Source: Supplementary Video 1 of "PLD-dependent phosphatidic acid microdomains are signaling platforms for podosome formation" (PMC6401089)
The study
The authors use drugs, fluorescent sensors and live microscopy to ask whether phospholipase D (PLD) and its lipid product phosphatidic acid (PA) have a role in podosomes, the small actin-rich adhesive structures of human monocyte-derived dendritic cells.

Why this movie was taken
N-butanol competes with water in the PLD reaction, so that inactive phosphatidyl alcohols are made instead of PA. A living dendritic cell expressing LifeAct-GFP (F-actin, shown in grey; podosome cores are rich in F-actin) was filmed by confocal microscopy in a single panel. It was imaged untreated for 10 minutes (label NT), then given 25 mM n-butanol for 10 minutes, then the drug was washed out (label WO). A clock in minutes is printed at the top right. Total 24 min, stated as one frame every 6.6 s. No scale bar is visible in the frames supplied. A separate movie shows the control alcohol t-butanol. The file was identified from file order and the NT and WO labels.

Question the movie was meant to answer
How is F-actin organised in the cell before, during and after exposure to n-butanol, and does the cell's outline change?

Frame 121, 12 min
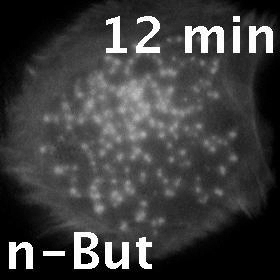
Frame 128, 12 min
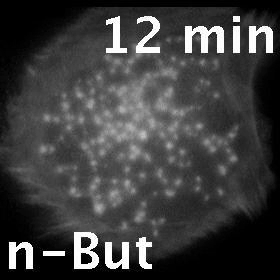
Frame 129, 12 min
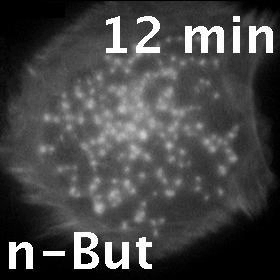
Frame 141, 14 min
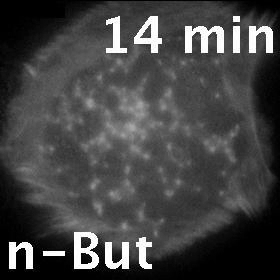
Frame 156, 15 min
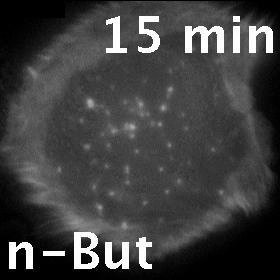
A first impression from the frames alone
The labels may not mark the real fluid changes, so the first core regrowth may occur while n-butanol is still present. Seen in frames: the clock advances almost evenly with frame number (about 6 s per frame, not 6.6) with no pause at either label switch. The n-butanol label lasts about 41 frames, roughly 4 min rather than the stated 10. Brightness steps occur not at the switches but around frame 129 and near frame 182. Core loss starts soon after the first step, and central cores are already brightening at about frames 156-162, before the WO label. Inference: if the steps are handling disturbances from pipetting, the drug arrived later than labelled and regrowth began before washout. Recovery would then be partly adaptation or escape from the alcohol, not reversal by washout. This changes how the PLD conclusion reads.

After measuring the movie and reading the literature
Washout label cannot date podosome regrowth
In a movie said to show actin adhesion dots vanishing in butanol and returning after it is washed away, the labels do not fit the stated timings or the visible disturbances, and slight regrowth starts just before the washout label, so this one cell cannot by itself show that washout caused recovery.

The test that would decide this, raw timestamps or a tracer in the butanol medium, cannot be run from the files. What follows is limited to one n-butanol washout cell, one t-butanol cell and one cell held in n-butanol.

Dendritic cells lose their podosomes in n-butanol, and the paper uses Video 1 to say they return on washout. The first reader doubted the timing. That observation holds. Labels switch at frames 121 and 163 with no image step and no clock pause. The drug label lasts about 4 min, against 10 stated. Only frames 129, 180-182 and 212-214 exceed the cell's untreated variation, and podosomes fade only after 129. The t-butanol movie carries the same two label frames, and in 2 of 2 movies nothing happens at 163. A reused template is the simplest reading, though inferred. No time has evidently been cut out.

Central podosomes turn upward at frame 155.5, about 45 s before the WO label. This early part is small: about 11% of recovery, with a slope inside the absolute range of untreated fluctuations, and growth is fastest around the label itself. Yet about 61% of recovery precedes the next visible disturbance.

Was butanol still there? I cannot tell. Drug addition left a mark in 4 of 5 movies, which suggests a wash before 163 should show. But t-butanol addition left none above noise, and Videos 4 and 9 contain large events with no label. So disturbances neither prove nor exclude a wash. Methods say cells were washed once podosomes had dissolved, which contradicts the legend's 10 min and suits a wash near the label.

Adaptation has some evidence against it. In Video 9, a cell in n-butanol for about 9.5 min keeps losing podosomes and regrows none until fMLP is added. In fixed cells at 25 mM, the fraction with podosomes is equally low at 5 and 20 min. These argue against adaptation as the usual behaviour but cannot exclude it in a minority, and uneven mixing remains untested.

Seen: labels and stated times disagree with each other and with the traces, and central regrowth starts slightly before WO. Untested: when the drug left and why regrowth began. The fixed-cell dose response, and the PLD2 inhibitor movie where podosomes stay lost, do not rest on this timing. Only the live reversibility claim is weakened. Reversible 1-butanol effects not reproduced by a PLD inhibitor are already known elsewhere. This is an annotation warning, not new podosome biology.

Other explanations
1. Optically silent wash at about 155-163, WO label nearly right: about 45%. For: Methods say treat until dissolution, then wash; slope peaks at 162-169; t-butanol addition was also nearly silent. Against: no step anywhere in 146-177, whereas addition in 4 of 5 movies (Videos 1, 3, 4, 9) left one.
2. Uneven mixing or dilution of the added alcohol, drug still present: about 33%. For: quick loss, early partial central regrowth before any visible event. Against: concentration never measured; not seen in Video 9 (0 of 1).
3. Real cellular adaptation: about 10%. For: same early upturn. Against: Video 9, about 9.5 min in n-butanol with no regrowth until fMLP (0 of 1); Fig. 1b gives about 14% of cells with podosomes at both 5 and 20 min in 25 mM. Neither excludes a minority.
4. Natural oscillation accounts for the pre-label upturn: about 10% as the whole explanation; it can also combine with rival 1.
5. Focus, drift or bleaching: under 5%; no image shift in 157-177 and outer signal flat while central rises.
6. Removed time: under 5%.

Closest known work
PMC6401089 (source, opened): same movie, reports reversal by washout; differs in taking the labels as fluid changes. Left as new: only the timing mismatch in its 2 butanol washout movies.
PMC4183593 (opened, passages): nearest independent paper. 1-butanol reversibly inhibits calcium entry and currents in perfused chromaffin cells, while a PLD inhibitor has no such effect. Same: fast reversal on washout; differs: cell, readout, no actin. It shows that reversal alone does not identify PLD.
PMC3557251 (not opened; search abstract only): PLD1/PLD2 loss or inhibition alters macrophage actin; no butanol timing seen there.
Six searches of open titles and abstracts found nothing on podosome regrowth in sustained n-butanol; this is not proof of absence.

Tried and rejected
Splices at label switches: rejected (a check was a failed script). Focus or drift as cause of the central rise: rejected. Counting brightening cores as proof of early regrowth: rejected, untreated frames give the same share. Claim that any wash must leave a mark: withdrawn after a check. Constant label offset: 121 to 129 is +8 frames but no event at 171. Matching 83-84 frame spacing of events in Videos 1 (129 to 212) and 2 (122 to 206) hints at one protocol with the wash at about 206-212, but 122 is not above noise, so I do not rely on it. Video 9 spot measures are contaminated by the fixed box and inset and even rise slowly before fMLP; I rely on mean LifeAct and images. The a check frame-difference spikes at 100 and 171 in Video 9 include label text; label-free masks give 99-104 and 174-179.

